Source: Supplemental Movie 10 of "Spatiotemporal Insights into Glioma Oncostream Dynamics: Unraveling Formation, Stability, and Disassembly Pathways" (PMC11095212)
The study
The authors culture GFP+ NPA cells, a mouse high-grade glioma line (NRAS-G12V, p53 and ATRX knockdown), on laminin-coated glass-bottom dishes. They use them as a model of oncostreams, their name for bundles of aligned, spindle-like cells, and test how cell density, matrix, cytoskeletal drugs, calcium and neurotransmitters affect cell organization and movement.

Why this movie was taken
It is the glutamate condition (1 mM) of the neurotransmitter tests; an untreated control and a histamine condition were filmed separately. Imaging began after treatment. Single panel, confocal, 20X; green is GFP in the glioma cells. Images are stated to be 10 min apart, over 16 h. The stated field is 425.10 × 425.10 µm (0.415 µm per pixel). No clock, label or scale bar is visible in the two frames seen. The identification follows the caption; the file number alone could also fit the neighbouring histamine movie.

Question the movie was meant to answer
How are the cells arranged and how do they move over time in the presence of glutamate?

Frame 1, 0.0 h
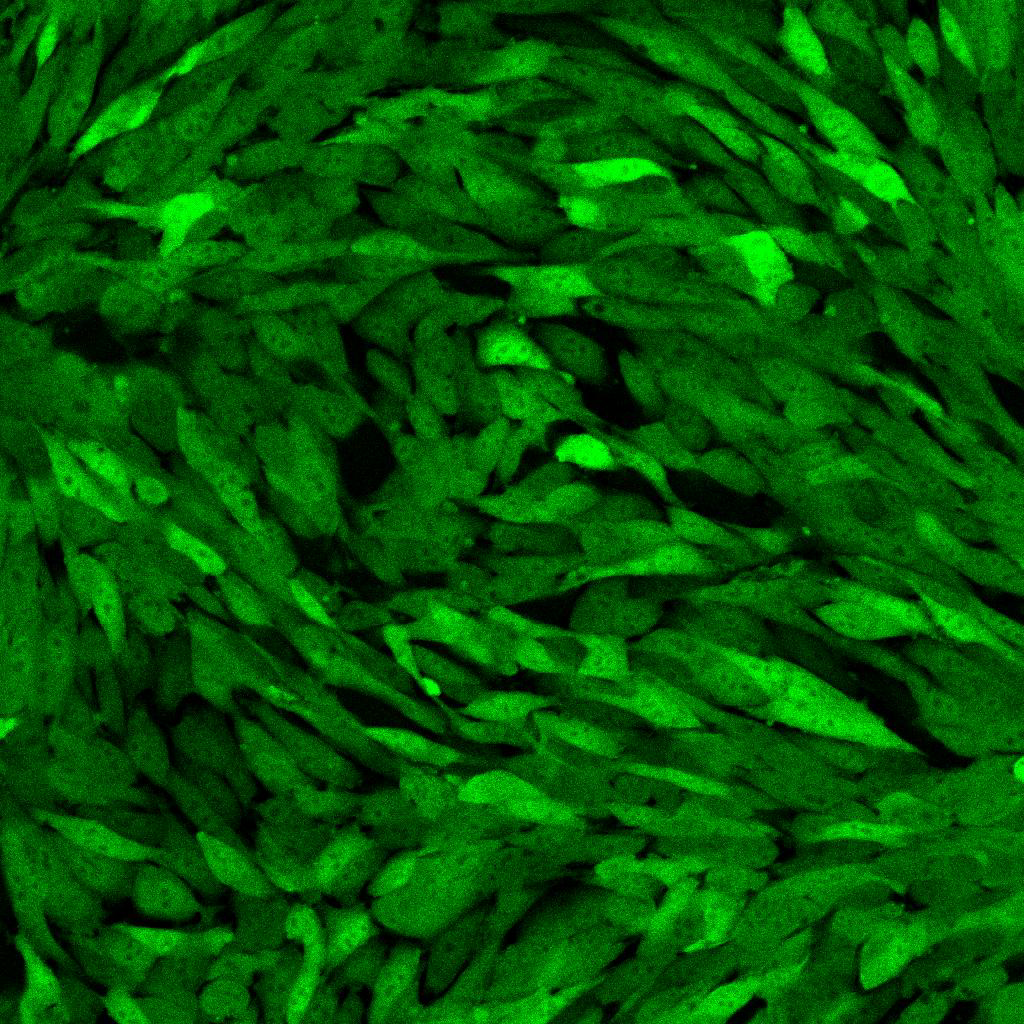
These mouse glioma cells have already packed into a nearly confluent sheet, in which crowding and contact with neighbours probably orient the spindle-shaped cells. Each cell crawls on laminin by gripping it through integrins, extending actin at its front and contracting its rear with actomyosin. At high density, elongated cells tend to align with their neighbours, and such aligned bundles are what the authors call oncostreams.

Glutamate is the test here. In other glioma work it can open calcium-permeable AMPA receptors and promote motility, but whether these cells respond that way is unknown. Treatment preceded imaging, so this frame is not an untreated baseline. GFP fills cytoplasm and nucleus, with nucleoli left darker; its cell-to-cell differences most likely reflect expression level or cell thickness, not calcium or glutamate signalling.

Order is local rather than uniform. Tapered cells arch together across the upper sheet and run obliquely in parallel through the middle and lower regions, while toward the lower right the shared axis tilts the other way. Between these domains, shorter, blunter cells point in mixed directions around small cell-free gaps, as expected where orientations conflict. Alignment gives an axis but no direction: neighbours could travel together, slide past one another in opposite directions, or barely move.

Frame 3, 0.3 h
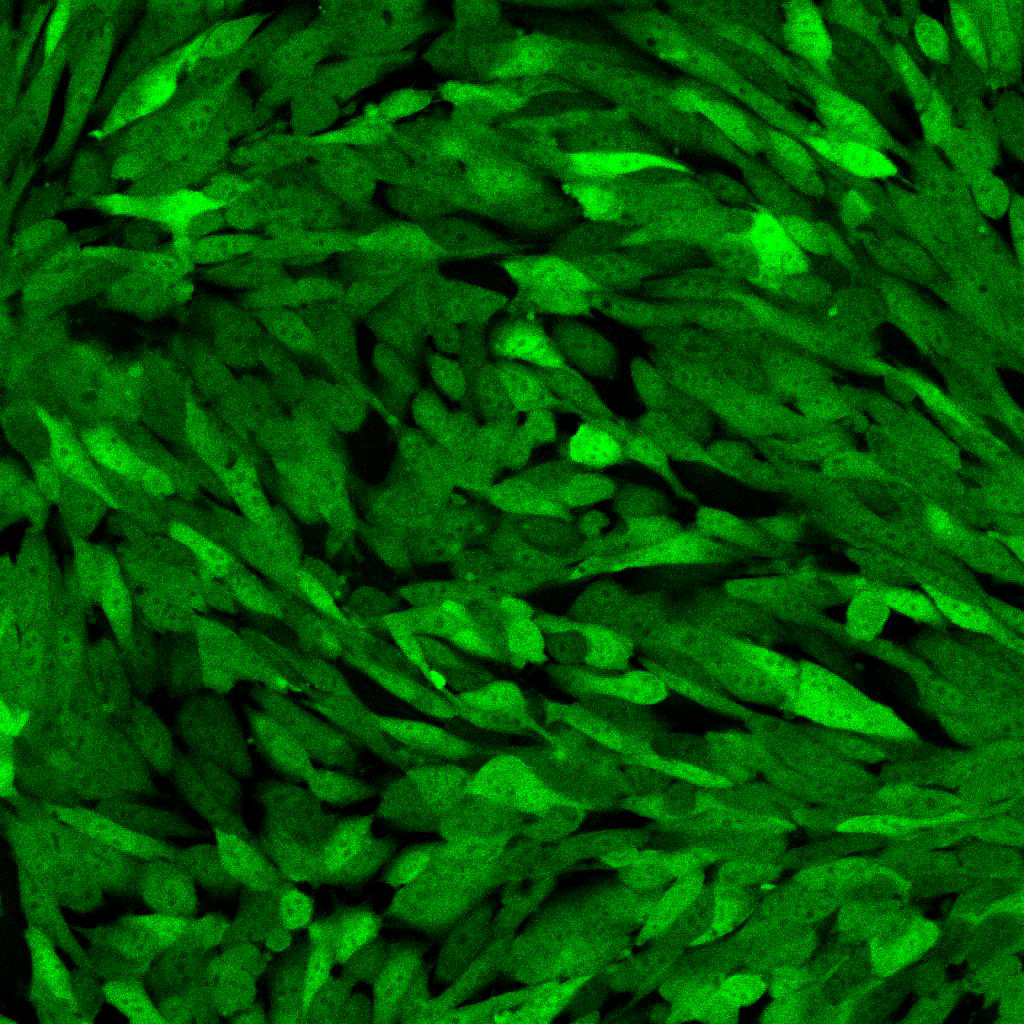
Over these 20 minutes, individual glioma cells change shape faster than the sheet reorganizes, so the arching and oblique domains keep their axes. Most bodies move by much less than a cell length, and the large, tapered bright cell in the lower right bundle barely moves. That suggests stable adhesions and crowding hold the pattern while cells adjust within it.

The clearest change is in that aligned region: a broad spindle cell shortens into a compact body within the first 10 minutes, then turns more crosswise to the bundle, opening space beside it. Fast actomyosin contraction with loss of adhesion at its ends probably drives this. Rounding before mitosis is possible, but no division or chromosomes are visible. Near the lower edge, what looks like one bent, elongated cell resolves into two neighbours: one draws up into a rounded body that keeps its nucleoli, so it is not in mitosis, while the other tapers and pulls away from it.

Dark slits widen between several neighbours, as expected if cells narrow or retract, though a small focus change could contribute. None of this can yet be credited to glutamate.

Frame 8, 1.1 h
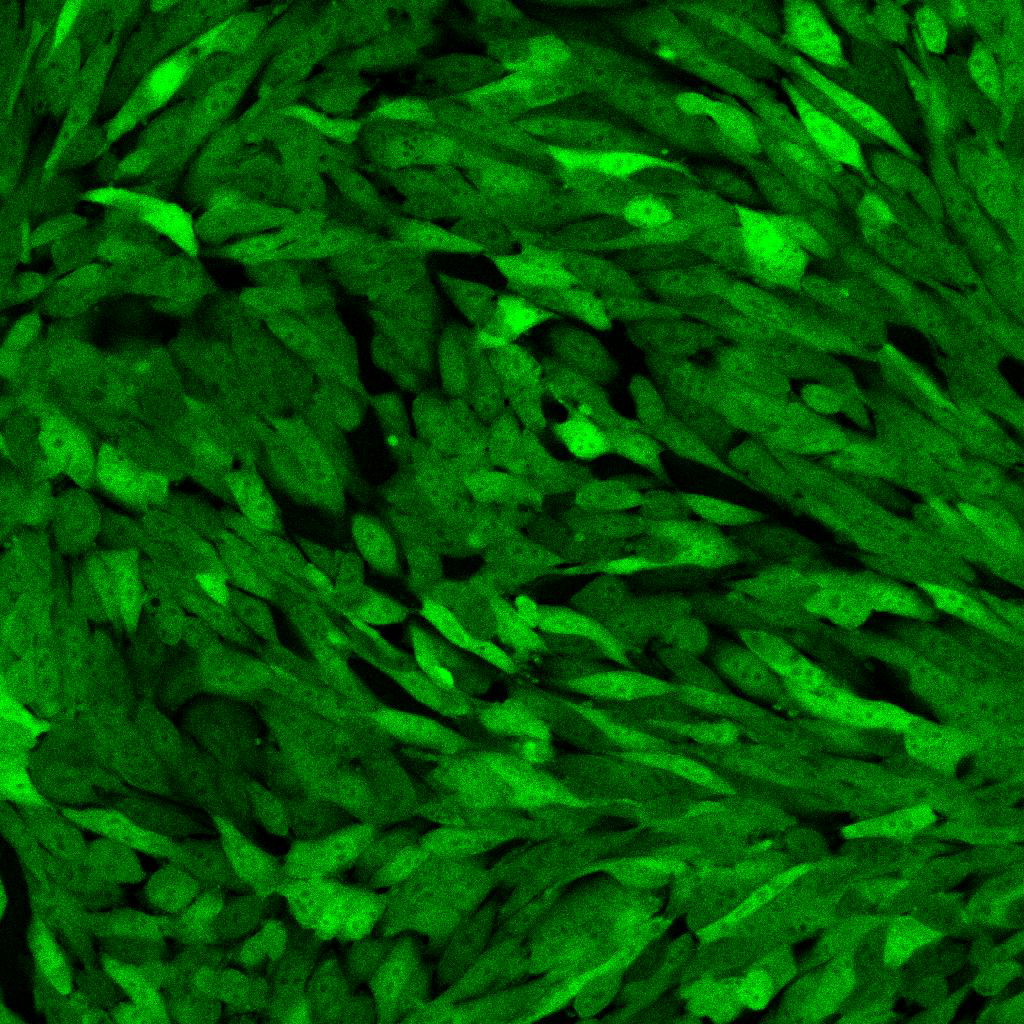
The glioma cells keep remodelling inside a sheet whose main axes hold, and compact cells now regain elongated or spread shapes. In the lower right bundle, the compact, crosswise cell stays rounded for about 20 minutes, then flattens and merges with the bundle's outline. A rounded cell near the centre of the sheet also puts out a tapered process. No daughter pair appears at either site, which favours temporary contraction and re-adhesion over mitotic rounding.

At the upper left, a three-armed cell withdraws its side processes and becomes a single curved spindle, probably as adhesions at the losing arms release while the remaining arm stays anchored. Blunt, curved cells in the middle narrow into oblique spindles, locally strengthening alignment, perhaps because neighbours confine sideways spreading.

Gaps among the lower left cells largely fill, whereas a slit right of centre lengthens along the cell axis. The sheet therefore redistributes its free space rather than simply loosening. Without the control, glutamate's part remains unknown.

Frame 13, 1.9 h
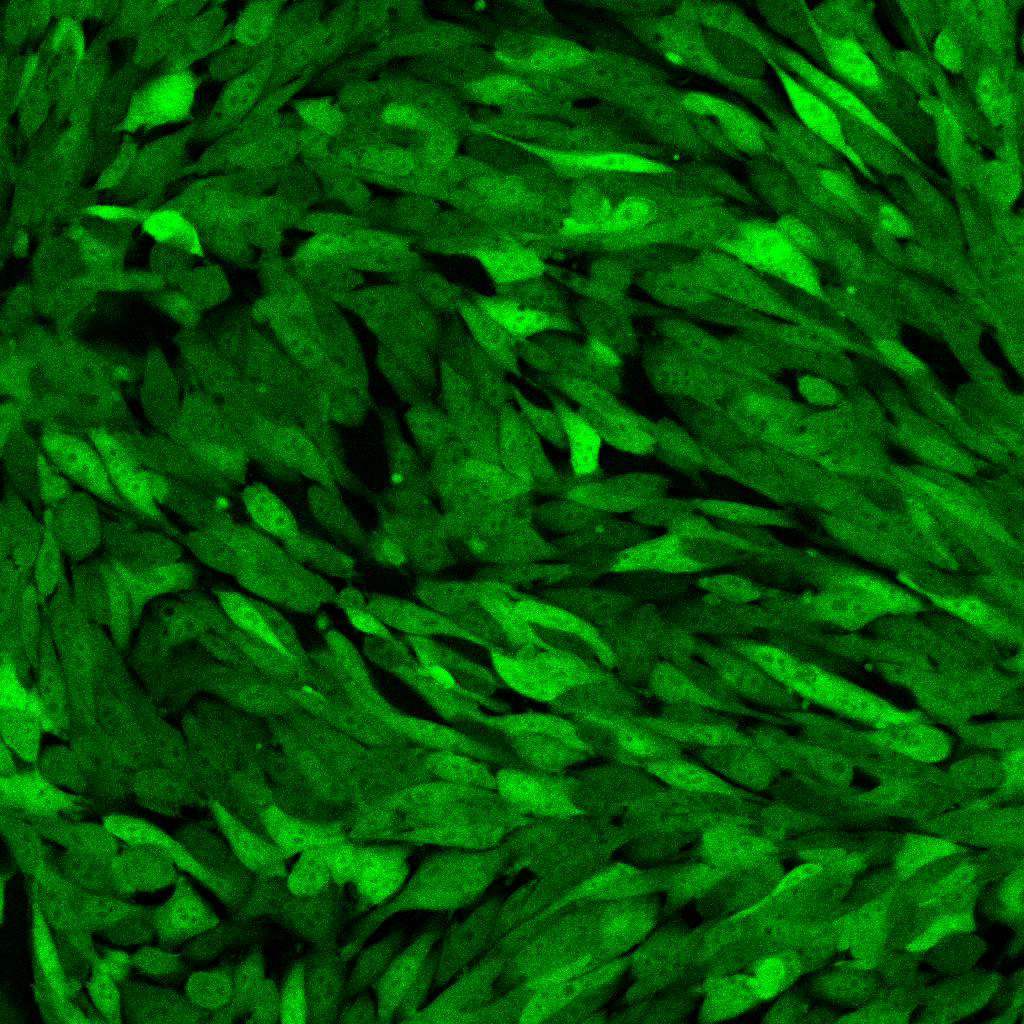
Within the oblique bundle, neighbouring glioma cells now move along a shared axis in opposite directions. Below the centre, one bright spindle broadens and advances toward the lower right by about a body length, while the cell ahead retracts its far end, rounds up and shifts back toward it. By 1.9 h the two meet and their outlines blend. Here alignment supplies an axis without a common direction, at least for this pair.

Other cells change shape by losing one end. At the upper left, a spindle steadily withdraws its tail into a blocky body, and the formerly three-armed cell draws its body to one end of a thin, still-anchored process, probably as actomyosin contracts against uneven adhesions. In contrast, a blunt cell in the upper right stretches along the local axis.

The slit right of centre narrows while space opens near the lower left edge. The broad domains persist, so local exchange continues without sheet-wide flow.

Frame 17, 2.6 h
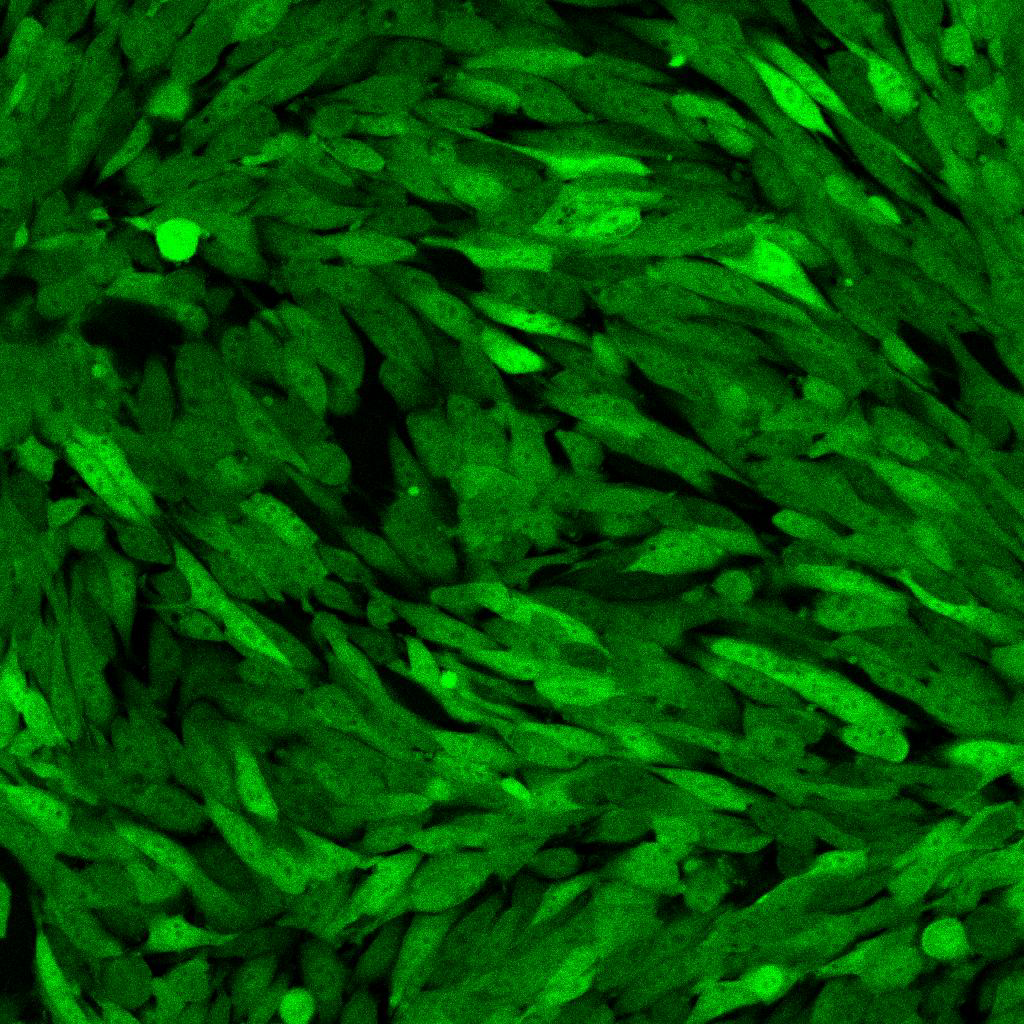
Glioma cells can travel quickly through this sheet while its broad axes hold. Near the centre, a bright cell that stood almost crosswise stretches along a slit, then glides toward the upper left, covering roughly 45–50 µm in 40 minutes. The gap probably offers a low-resistance path guided by neighbours. In the lower right bundle, a touching bright pair shifts the same way more slowly, leaving space behind its blunt end; the seam between the two cells reappears, which favours temporary contact or overlap over fusion.

Rounding now occurs at several sites. The formerly three-armed cell becomes a bright sphere with thin remnants, probably retraction fibres, and two spread or spindle cells near the lower edge also become spheres. Their brightness fits thicker bodies. Mitotic rounding, detachment and strong contraction all remain possible, since no daughters have appeared.

Meanwhile, a spindle left of centre lengthens and two parallel neighbours pack closer, locally strengthening alignment.

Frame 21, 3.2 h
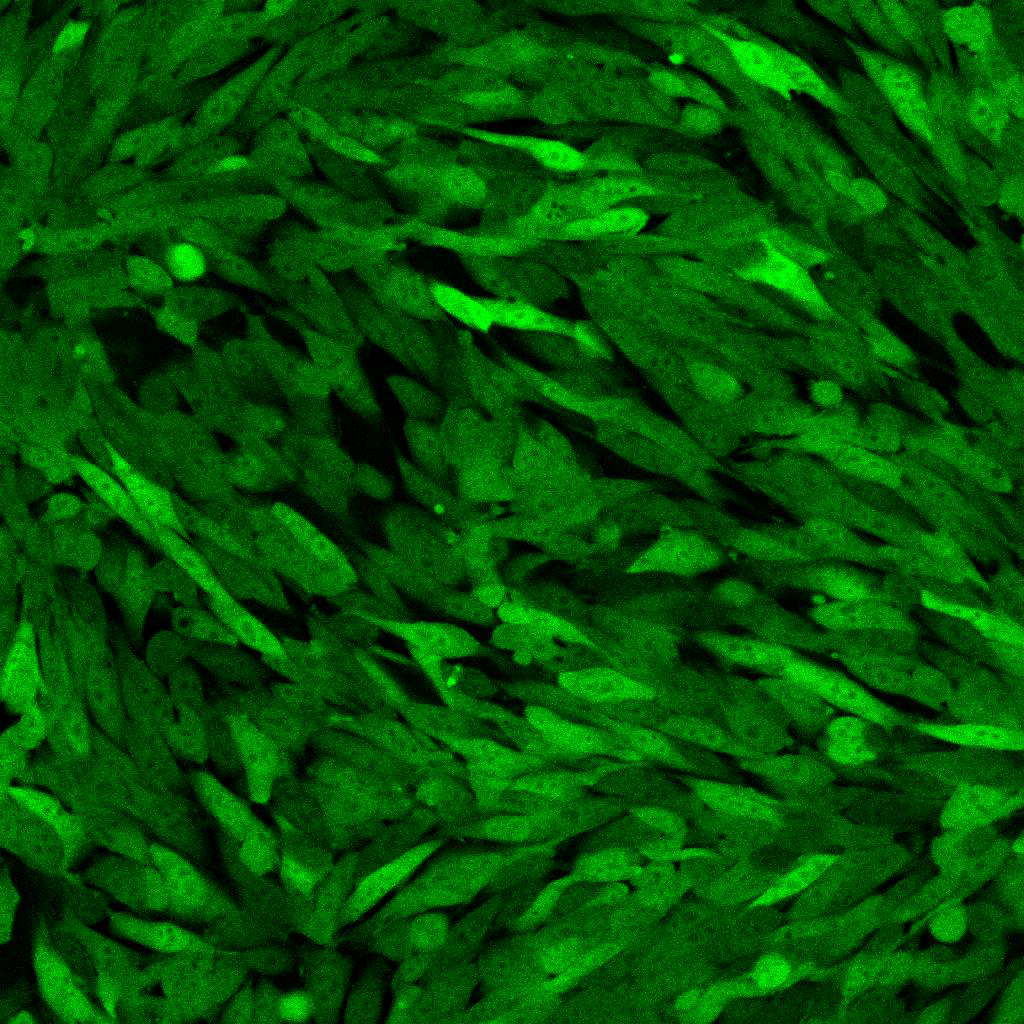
Glioma cells are extending into local chains as neighbours lengthen, slide and separate within a stable large-scale pattern. Left of centre, a broad bright body resolves into two narrow spindles, probably cells that had overlapped. The spindle beyond them stretches back until the three form an almost continuous oblique file, as expected if traction and lateral crowding act along one axis.

The fast central cell continues toward the upper left by about another 30 µm, sliding past a nearly stationary neighbour until it lies ahead of it. In the lower right pair, the blunt cell rounds up and draws apart while its partner tapers, confirming contact rather than fusion.

Adhesion is less stable elsewhere. Below the centre, an arched bright spindle keeps its taper while a dimmer, lobed neighbour emerges from beneath it with a small round knob on its edge. The dimmer cell still shows a nucleus, so the knob is probably a bleb pushed out under actomyosin pressure or a piece of retracting membrane. The earlier spheres persist without visible daughters. A dim cell process divides the central gap into slits.

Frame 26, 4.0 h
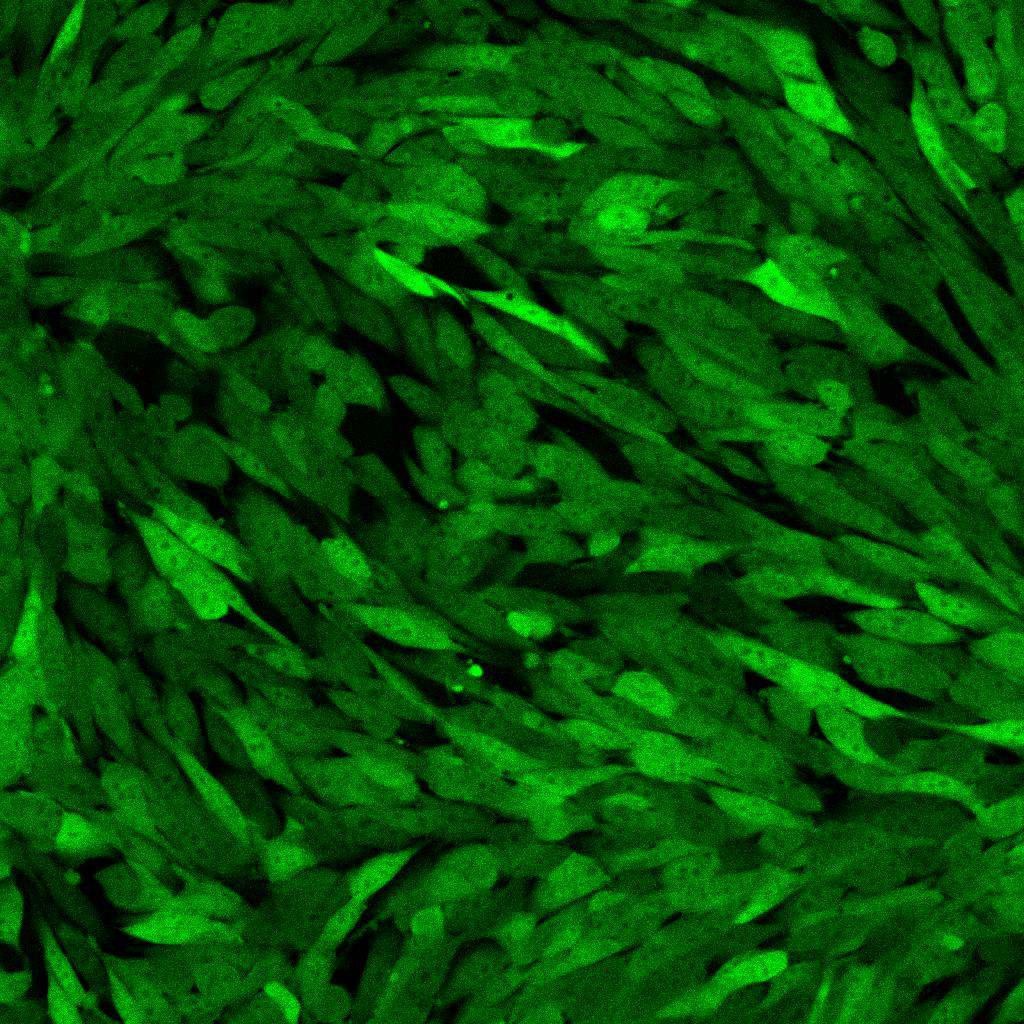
Several glioma cells that had rounded up now re-elongate, so rounding in this sheet is often reversible. The compact cell beside the large spindle in the lower right bundle spreads within about 20–30 minutes, then tapers, and a sphere near the lower edge becomes oval along the local axis. No daughters appear at either site, which favours temporary contraction over mitosis. The sphere at the upper left fades within about 20 minutes instead, through flattening or leaving the focal plane.

Below the centre, two overlapping cells part ways. The dimmer, lobed one regains a smooth, elongated outline and leaves its knob behind as a small round remnant. The bright spindle above it instead collapses from about 45 µm to a compact body of about 20 µm between 3.7 and 4.0 h. Strong contraction, detachment or early death could explain it.

The oblique file at the left proves transient. Its rear spindle advances while the front one draws back, until both overlap in one broad outline with two sets of nucleoli, and a third cell lies alongside. The fast central cell shortens, then extends forward about another 28 µm, narrowing its tail. Alignment thus outlasts particular neighbour contacts, and any glutamate effect remains unresolved.

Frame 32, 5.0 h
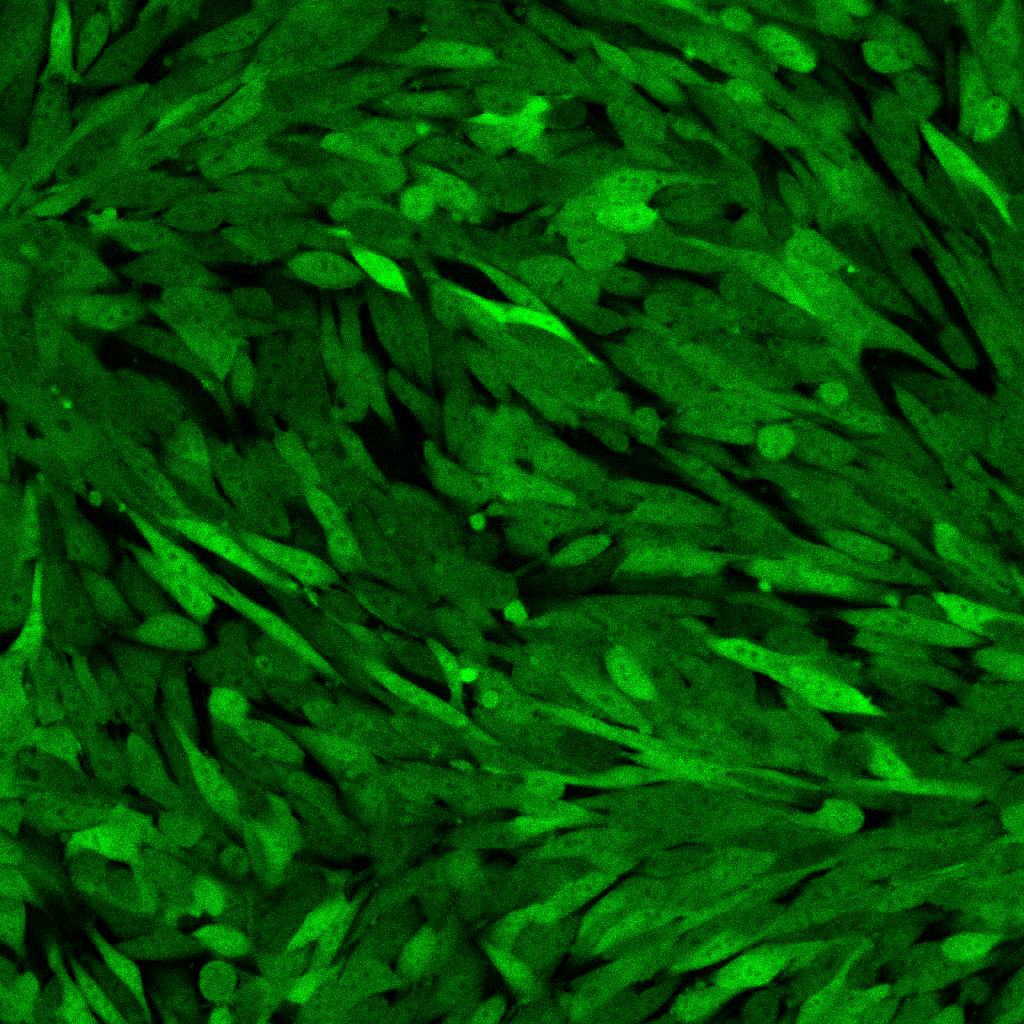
Opposing movement along the oblique axis rebuilds a multicellular file. The overlapped pair slides apart: over about 50 minutes its thin leading process fills out, and a narrow spindle separates toward the lower right, leaving a shorter body behind. The spindle ahead shortens its rear tail and lines up with it, while a parallel neighbour slides about 50 µm toward the upper left. Shared guidance with independent polarity fits better than bundle-wide flow.

The fast central cell slows to roughly 17 µm this hour as its tail retracts, so its run was a burst rather than a steady speed.

Near the lower left edge, a cell that rounds up by 4.5 h gives way at about 4.9 h to two adjoining bodies. The larger holds a dark figure, as expected where condensed chromosomes exclude GFP, so it has probably divided. A smooth sphere about 17 µm across just below does not split.

Below the centre, the collapsed bright cell shrinks to about 10 µm by 4.2 h and stays that small, without re-spreading, while bright fragments persist nearby. Death is now more likely there, though nothing in this movie reports it directly.

